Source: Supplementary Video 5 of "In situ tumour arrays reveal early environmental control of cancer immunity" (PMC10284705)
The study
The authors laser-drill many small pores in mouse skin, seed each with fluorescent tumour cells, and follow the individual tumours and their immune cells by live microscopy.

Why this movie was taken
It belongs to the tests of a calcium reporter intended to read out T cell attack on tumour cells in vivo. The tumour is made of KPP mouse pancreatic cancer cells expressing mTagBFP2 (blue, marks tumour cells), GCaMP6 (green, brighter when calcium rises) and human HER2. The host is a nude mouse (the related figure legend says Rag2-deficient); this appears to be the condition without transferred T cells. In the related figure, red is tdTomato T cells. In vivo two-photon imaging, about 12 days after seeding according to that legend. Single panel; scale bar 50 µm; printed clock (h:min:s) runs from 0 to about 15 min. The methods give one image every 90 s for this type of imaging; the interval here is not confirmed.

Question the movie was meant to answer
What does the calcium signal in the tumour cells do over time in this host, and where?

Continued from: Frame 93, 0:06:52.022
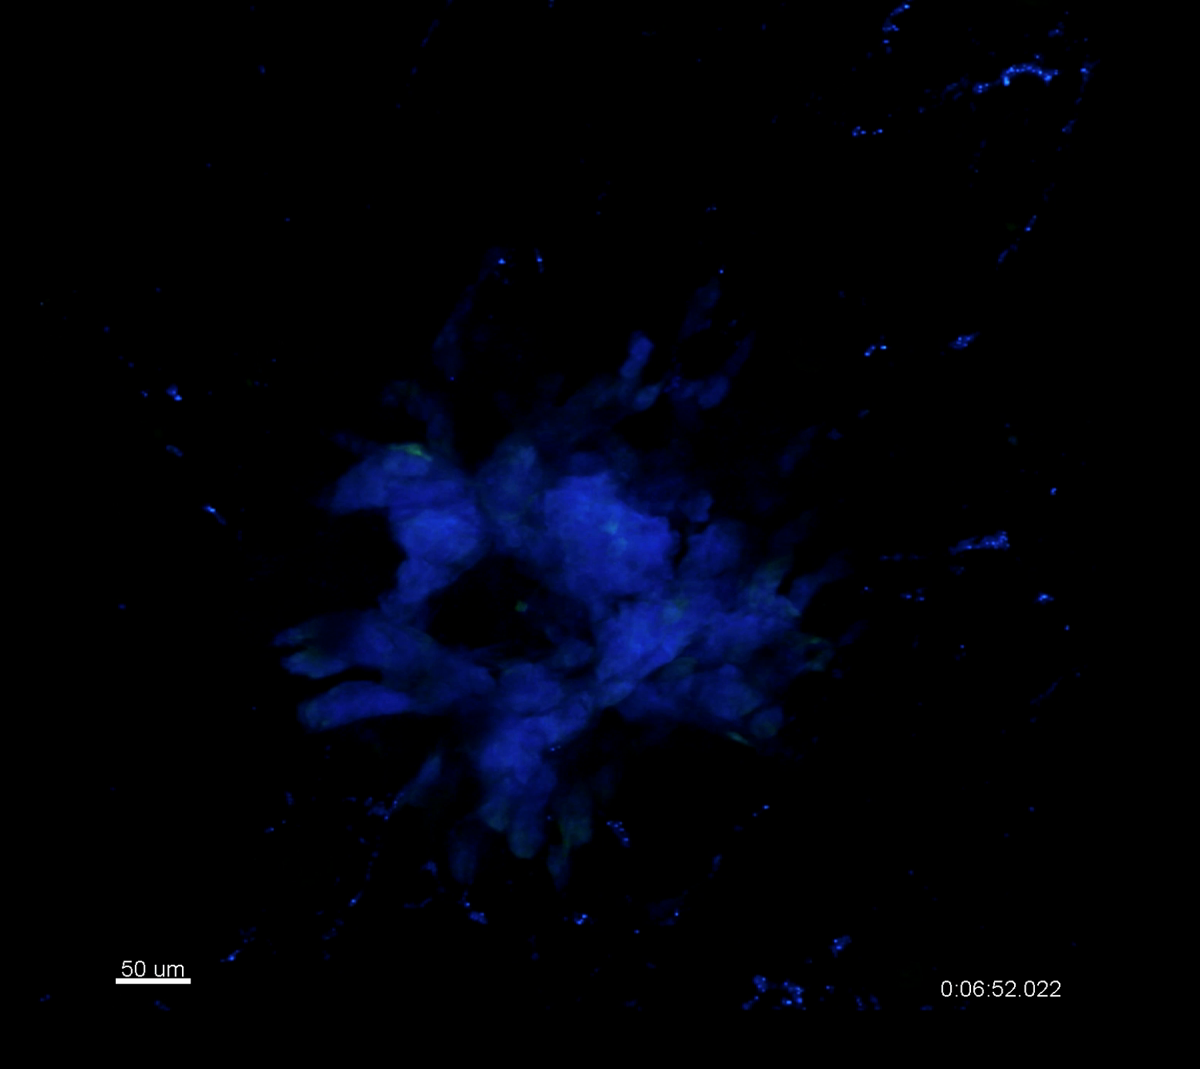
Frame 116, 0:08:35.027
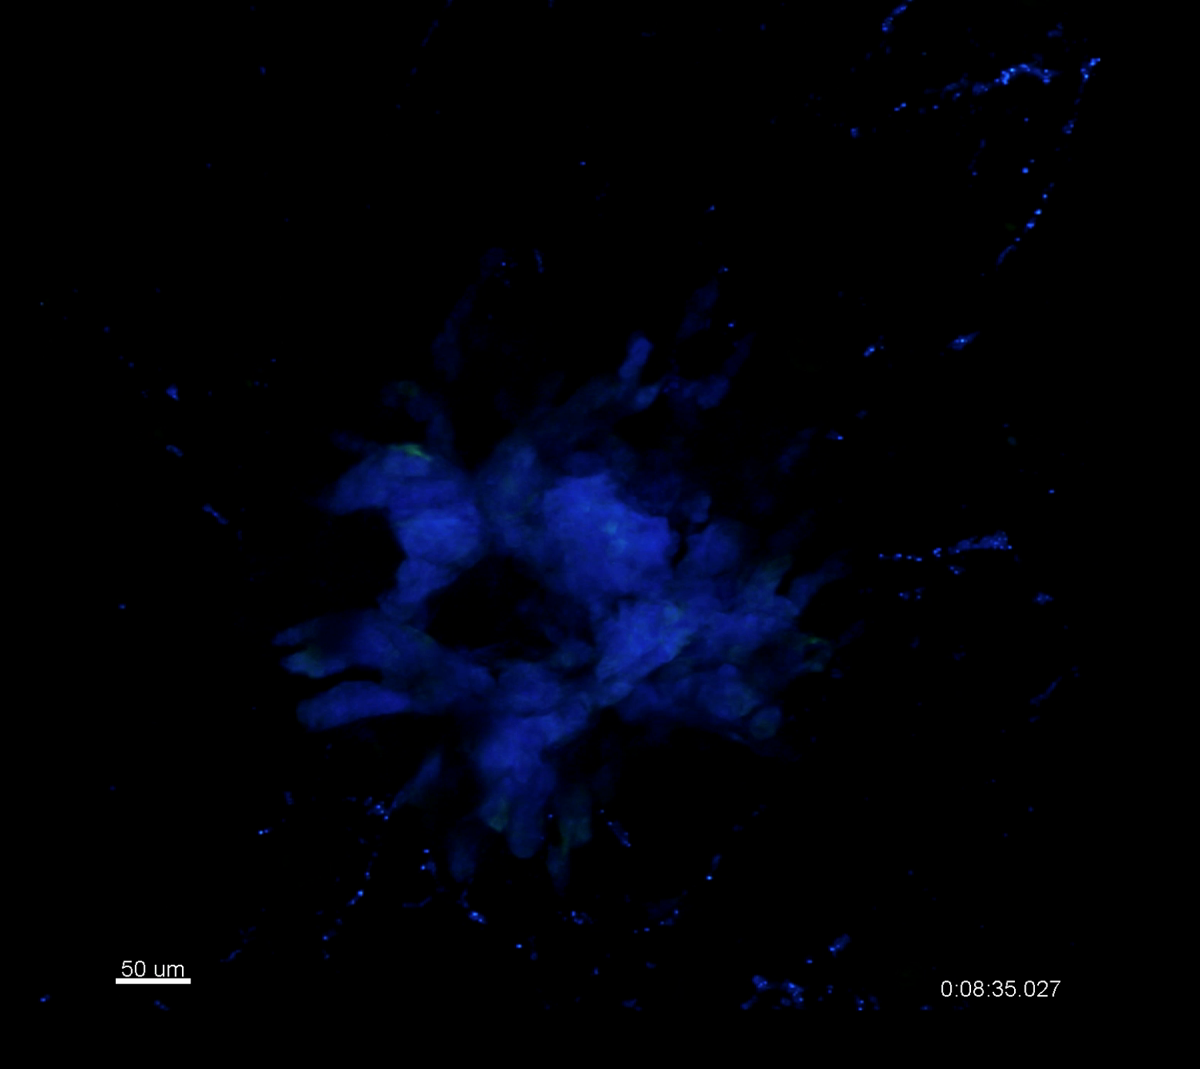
The spindle-shaped cell under the large lobe has fired its third and strongest calcium transient and recovered. It was dim at 6:35, strongly GCaMP6-bright at 7:09 and back to baseline by 7:52, with the same position and outline, about 25 by 12 µm, as at 2:43 and 4:00. One cell is therefore cycling between calcium release and refilling at irregular gaps of about one and three minutes. The signal filled that cell and stopped at its borders while neighbours stayed dim, which suggests that calcium, or a messenger such as IP3, did not spread effectively through gap junctions. A rise and fall within less than about 80 s again fits store release and pumping, with no sign of lasting membrane damage.

A faint strand cell above the mass brightened weakly at 7:09. The lowest lobe's tip cell rose slightly at 7:52, and both were back down at the next measurement. The slender flank cell had faded by 7:09, so its rise was brief too. The upper-edge cell has stayed positive throughout, so higher reporter expression or a raised resting level fits it better than a transient.

The central spot stayed on from 6:35 through 7:52 and was gone by 8:26, with the mTagBFP2 beneath it unchanged, which argues against the cell simply changing depth.

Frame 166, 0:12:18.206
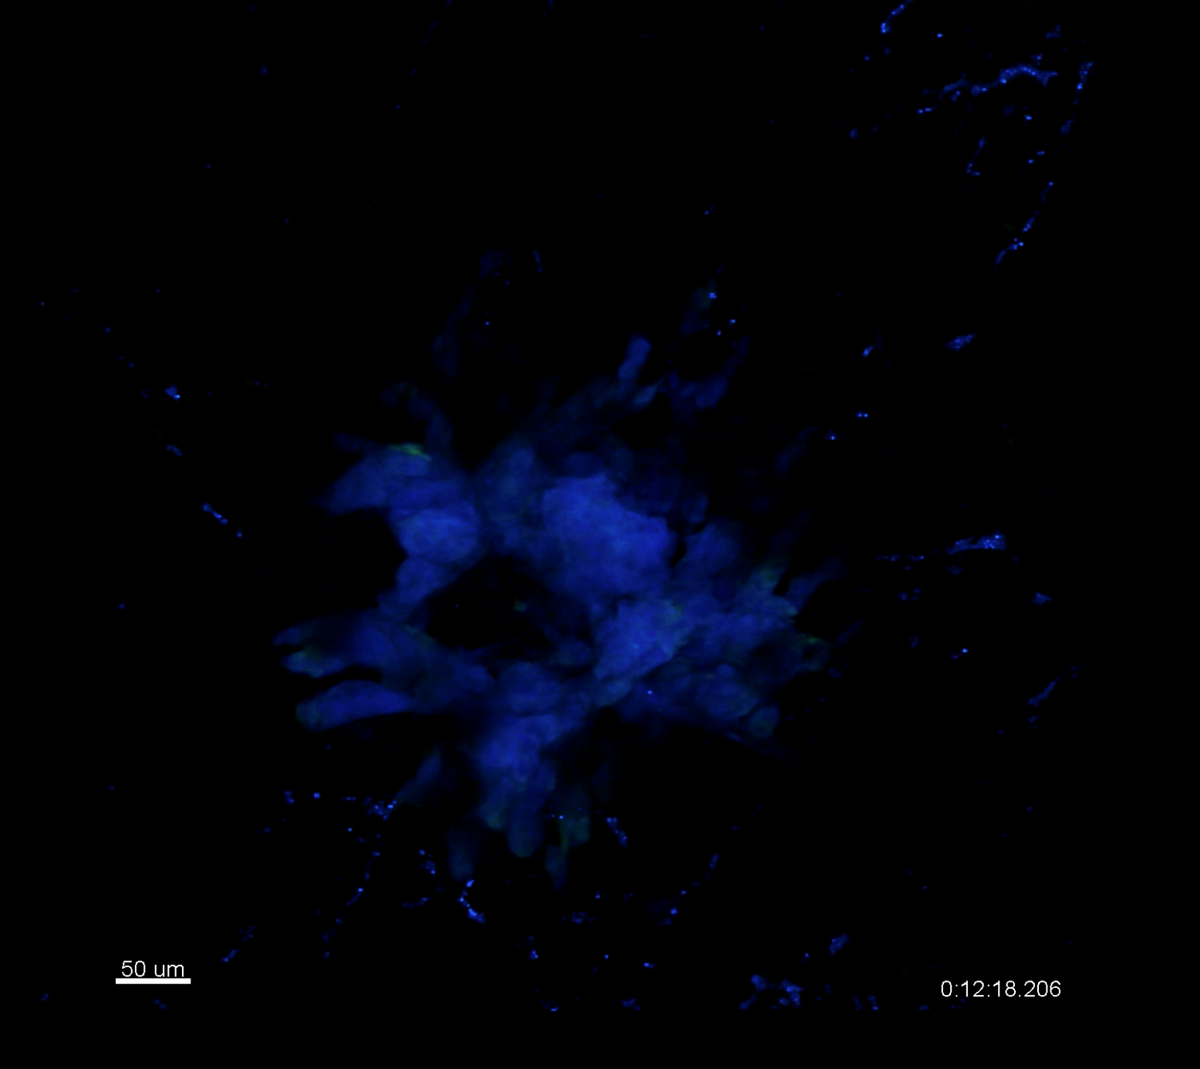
Tumour cells keep firing brief calcium transients at scattered sites, and several sites are now active in turn. At 9:09 the side of the lowest lobe lit up in GCaMP6 across a folded patch about 26 by 17 µm, one large cell or two overlapping ones, and was dim by 9:43. Part of that site rose again at 10:26, brightened at 11:00 and faded by 11:43. A small area where the mass borders the unlabelled centre also rose at 9:09 and faded over the next two volumes.

The end of a flank cell was raised at 9:43 and 10:26 and dim by 11:00. At 10:26 a thin spindle-shaped cell at the rim below the centre gave the brightest flash so far, and it was dim again at 11:00. The lowest lobe's tip cell then fired strongly at 11:43 and was dim by 12:18, about six minutes after its first strong flash. A cell that can reload and recover has probably kept a working membrane and stores, which weakens lethal pore damage as the cause.

The lobe's side fired both before and after the rim, and the flank before it, so the order gives no sign of a signal spreading from the rim to the tip. Independent firing remains simplest. The upper-edge cell stays positive. mTagBFP2 has dimmed by about a fifth over the whole mass, probably by bleaching or a focus change, but no tumour cell is lost and none visibly migrates.

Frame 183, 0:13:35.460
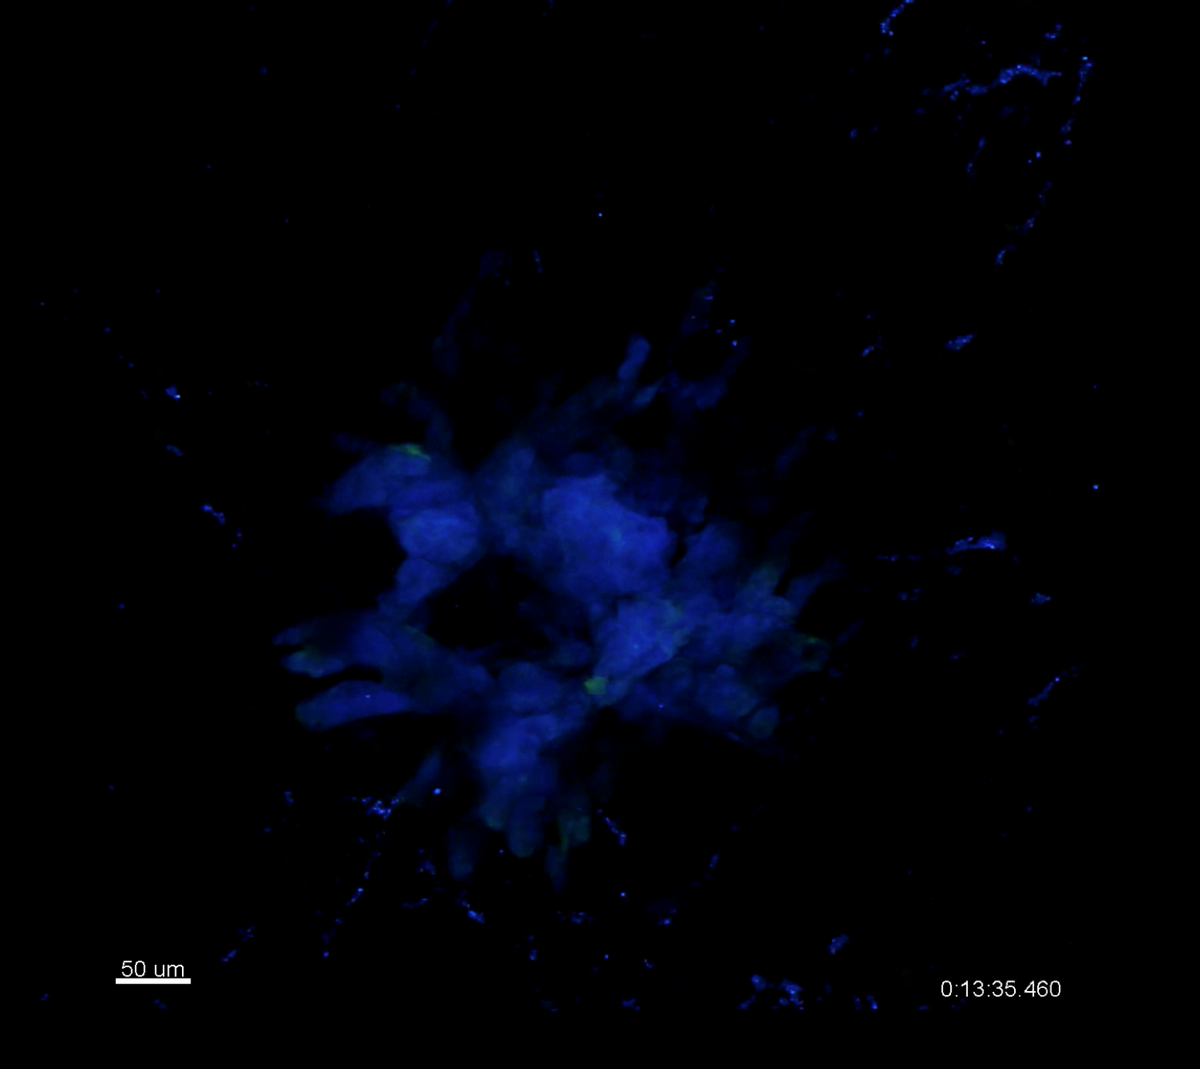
The tumour cells are still firing calcium transients singly, now at two separate sites. The side of the lowest lobe brightened modestly in GCaMP6 at 13:01 and was back near rest at 13:35. This is the same site that fired at 9:09 and 11:00, so cells there release calcium repeatedly. By 13:35 a compact, cell-sized part of the mass, where the large lobe meets the lowest lobe, had become clearly brighter after staying at rest until then. Steady mTagBFP2 there argues for a calcium rise, probably store release in one cell, though its recovery is not yet seen. The two events followed each other within tens of seconds, but cells between them stayed dim, so chance fits as well as signalling. The upper-edge cell remains steadily positive.

The central spot was on at 12:18 and gone by 13:01, again in the same place, so it behaves like a small, repeatedly active tumour cell or process.

The pattern is identical from 13:01 to 13:18 because one volume was held, so transient durations are known only to within one or two measurements. With no visible T cells, single flashes remain background activity, and no tumour cell is visibly lost.

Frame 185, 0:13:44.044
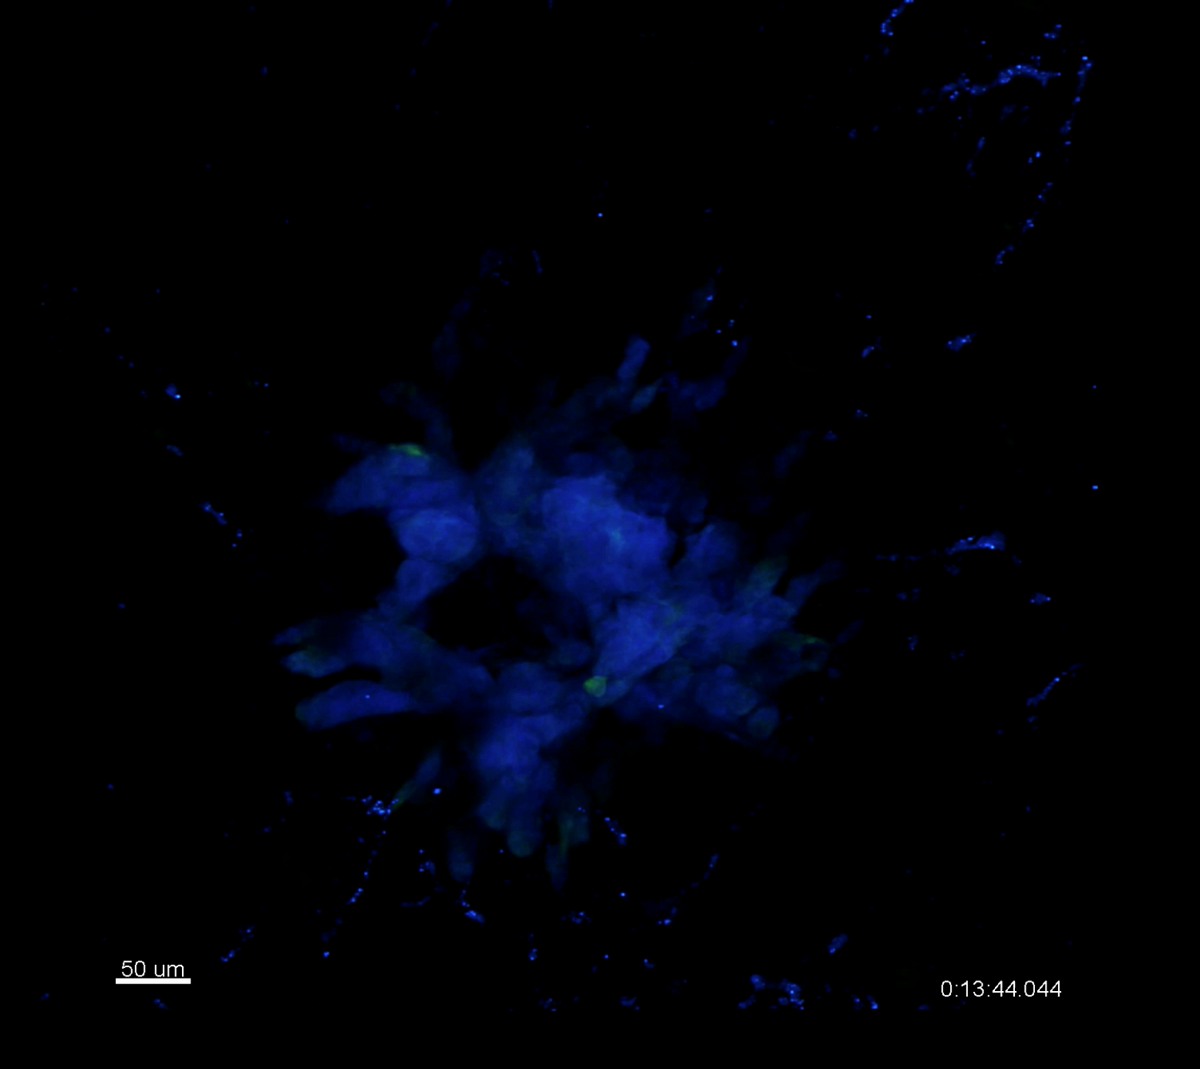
The cell where the large lobe meets the lowest lobe shows the same raised calcium as in the last frame, because this is the same volume shown more sharply. It therefore cannot tell whether the rise is lasting. The sharper picture does show GCaMP6 outlining a small, rounded body about 10 to 15 µm across, with dim neighbours, which strengthens the reading of one cell, or one cell's end, rather than a patch of tissue. Store release not yet pumped away is the likely cause. A rounded shape could also belong to a damaged or dying cell, and only its recovery or persistence will separate these.

The slender cell lying apart beside the lowest lobe shows clearer GCaMP6 at its outer end, as it did at 9:09. Its signal may have risen with this volume, but the sharpening and the bright granules beside it make that uncertain. The upper-edge cell stays positive, and no T cells are visible.

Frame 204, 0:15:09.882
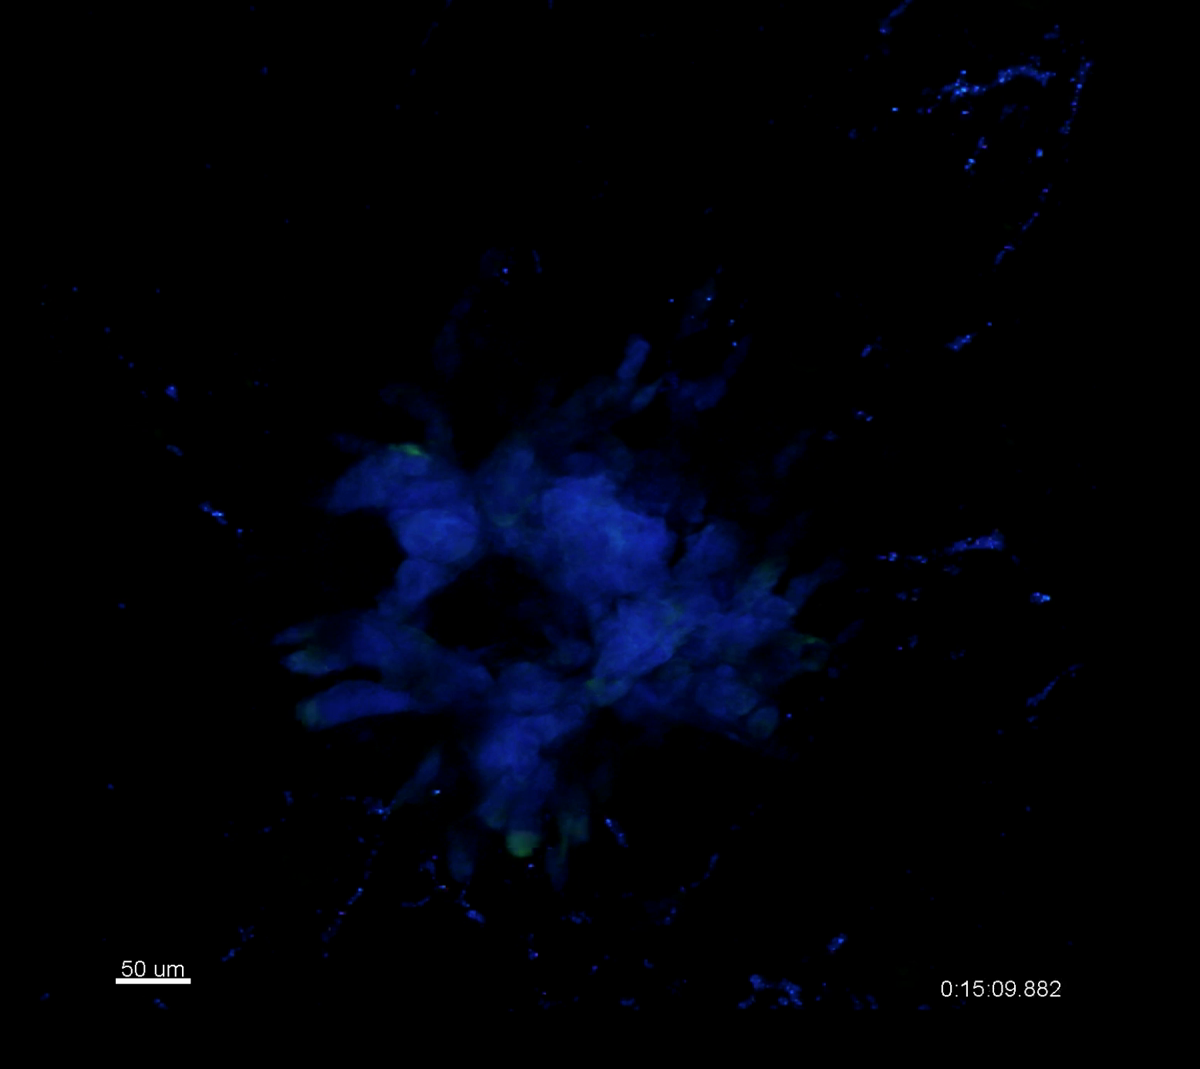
The tumour cells are still firing calcium transients singly, and the lowest lobe's tip cell is rising towards its third strong flash. Its GCaMP6 was modestly raised at 14:18 and clearly brighter by 15:01, about three minutes after its second flash. This cell probably cycles irregularly between store release and refilling, and its rise can take more than one measurement.

The cell where the large and lowest lobes meet has recovered only in part. By 14:18 its GCaMP6 had lost about 60% of its rise, and it still looks raised in the last frames, with its mTagBFP2 intact. A slowly clearing transient is likelier than a dying cell, but full recovery is not seen. The slender cell beside the lowest lobe lost its outer-end signal at the same step, so that may have been a real rise. Two flank cells brightened at their outer ends at 14:18. By 15:01 one was back at baseline and the other had faded only partly, so calcium may have risen locally there. The central spot came on at 14:18 and was gone by 15:01.

New volumes arrive about every 39 s, too coarse to time these events or trace spread. Over these 15 minutes, with no visible T cells, the background is scattered, mostly reversible flashes, without visible tumour cell loss.

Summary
These pancreatic tumour cells form a lobed mass with strands radiating into the dermis, and they mostly hold calcium near rest while scattered single cells flash and recover. One spindle-shaped cell under the large lobe fired at 2:43, 4:00 and 7:09, with the same position and outline each time. The lowest lobe's tip cell was modestly bright at first, then flashed at 5:52, 11:43 and 15:01. The side of that lobe fired at 9:09, 11:00 and 13:01. Single strong flashes came from a strand tip at 4:00 and a rim cell at 10:26. A cell where two lobes meet flashed at 13:35 and had only partly recovered by the end. Store release followed by pumping and refilling is the likely mechanism, but brief calcium entry is possible.

Cells bordering the flashing ones usually stayed dim and no wave was seen. The tumour kept its outline and lost no visible cells. mTagBFP2 dimmed by about a quarter, probably from bleaching or focus drift. New volumes came about every 39 s, and video compression held small changes between them, so true durations and fast spread are unresolved.

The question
Without visible T cells, the tumour cells show low calcium with sparse, mostly reversible rises in single cells or small patches, more often at lobe margins and strand tips but also within the mass. The movie shows this clearly in one tumour over 15 minutes: the three under-lobe flashes, the tip cell (bright at 15:09, dim at 6:52 and 12:18), and the constantly positive upper-edge cell.

It only partly answers the wider question. Brief flashes alone cannot identify T cell attack: in culture, sublethal perforin events raised tumour-cell calcium for a median of 30 s and 90% of the hit cells survived (PMC8410835). Here T cells are not visible, but unseen NK cells could remain. In the study's companion movie with T cells and the bispecific antibody that forces killing, groups of neighbouring tumour cells brighten together and many more are active at once, so number and clustering separate the conditions better than any single flash. Display settings may differ between those movies, and projected depth, uneven expression and coarse sampling limit the reading.

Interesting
Some sites fire repeatedly while most cells stay silent. The under-lobe cell, the lowest tip cell and the lobe's side may have greater agonist sensitivity or fuller stores. I am confident of recurrence, and of cell identity for the under-lobe cell; the lobe-side patch may hold two cells. Imaging every second, with IP3-receptor or store-operated entry inhibitors, would test the mechanism.

A small GCaMP6 spot in the unlabelled centre switched on about five times in exactly the same place, over faint mTagBFP2 that did not change with it. It is probably the tip of a thin tumour cell or process that crosses the gap. I am moderately confident; a depth-resolved stack would settle it.

GCaMP6 often appears at the outer ends of elongated cells, including the lowest tip, the strand tip at 4:00 and flank cells at 0:00, 4:35 and 14:18. Local calcium could steer adhesion or protrusion, but thickness or uneven reporter could look similar. My confidence is low. A ratiometric calcium sensor with an actin marker, followed for hours, would separate these.

Most granules in the chains around the tumour keep their places from one volume to the next, with slow turnover over minutes, and their number about doubles at one distant site between 1:25 and 12:18. They may be autofluorescent cargo in macrophages or cells along vessels or nerves. I am moderately confident of the change, not the source; depth drift could contribute. Macrophage, vessel and nerve labels with spectral imaging would identify them.

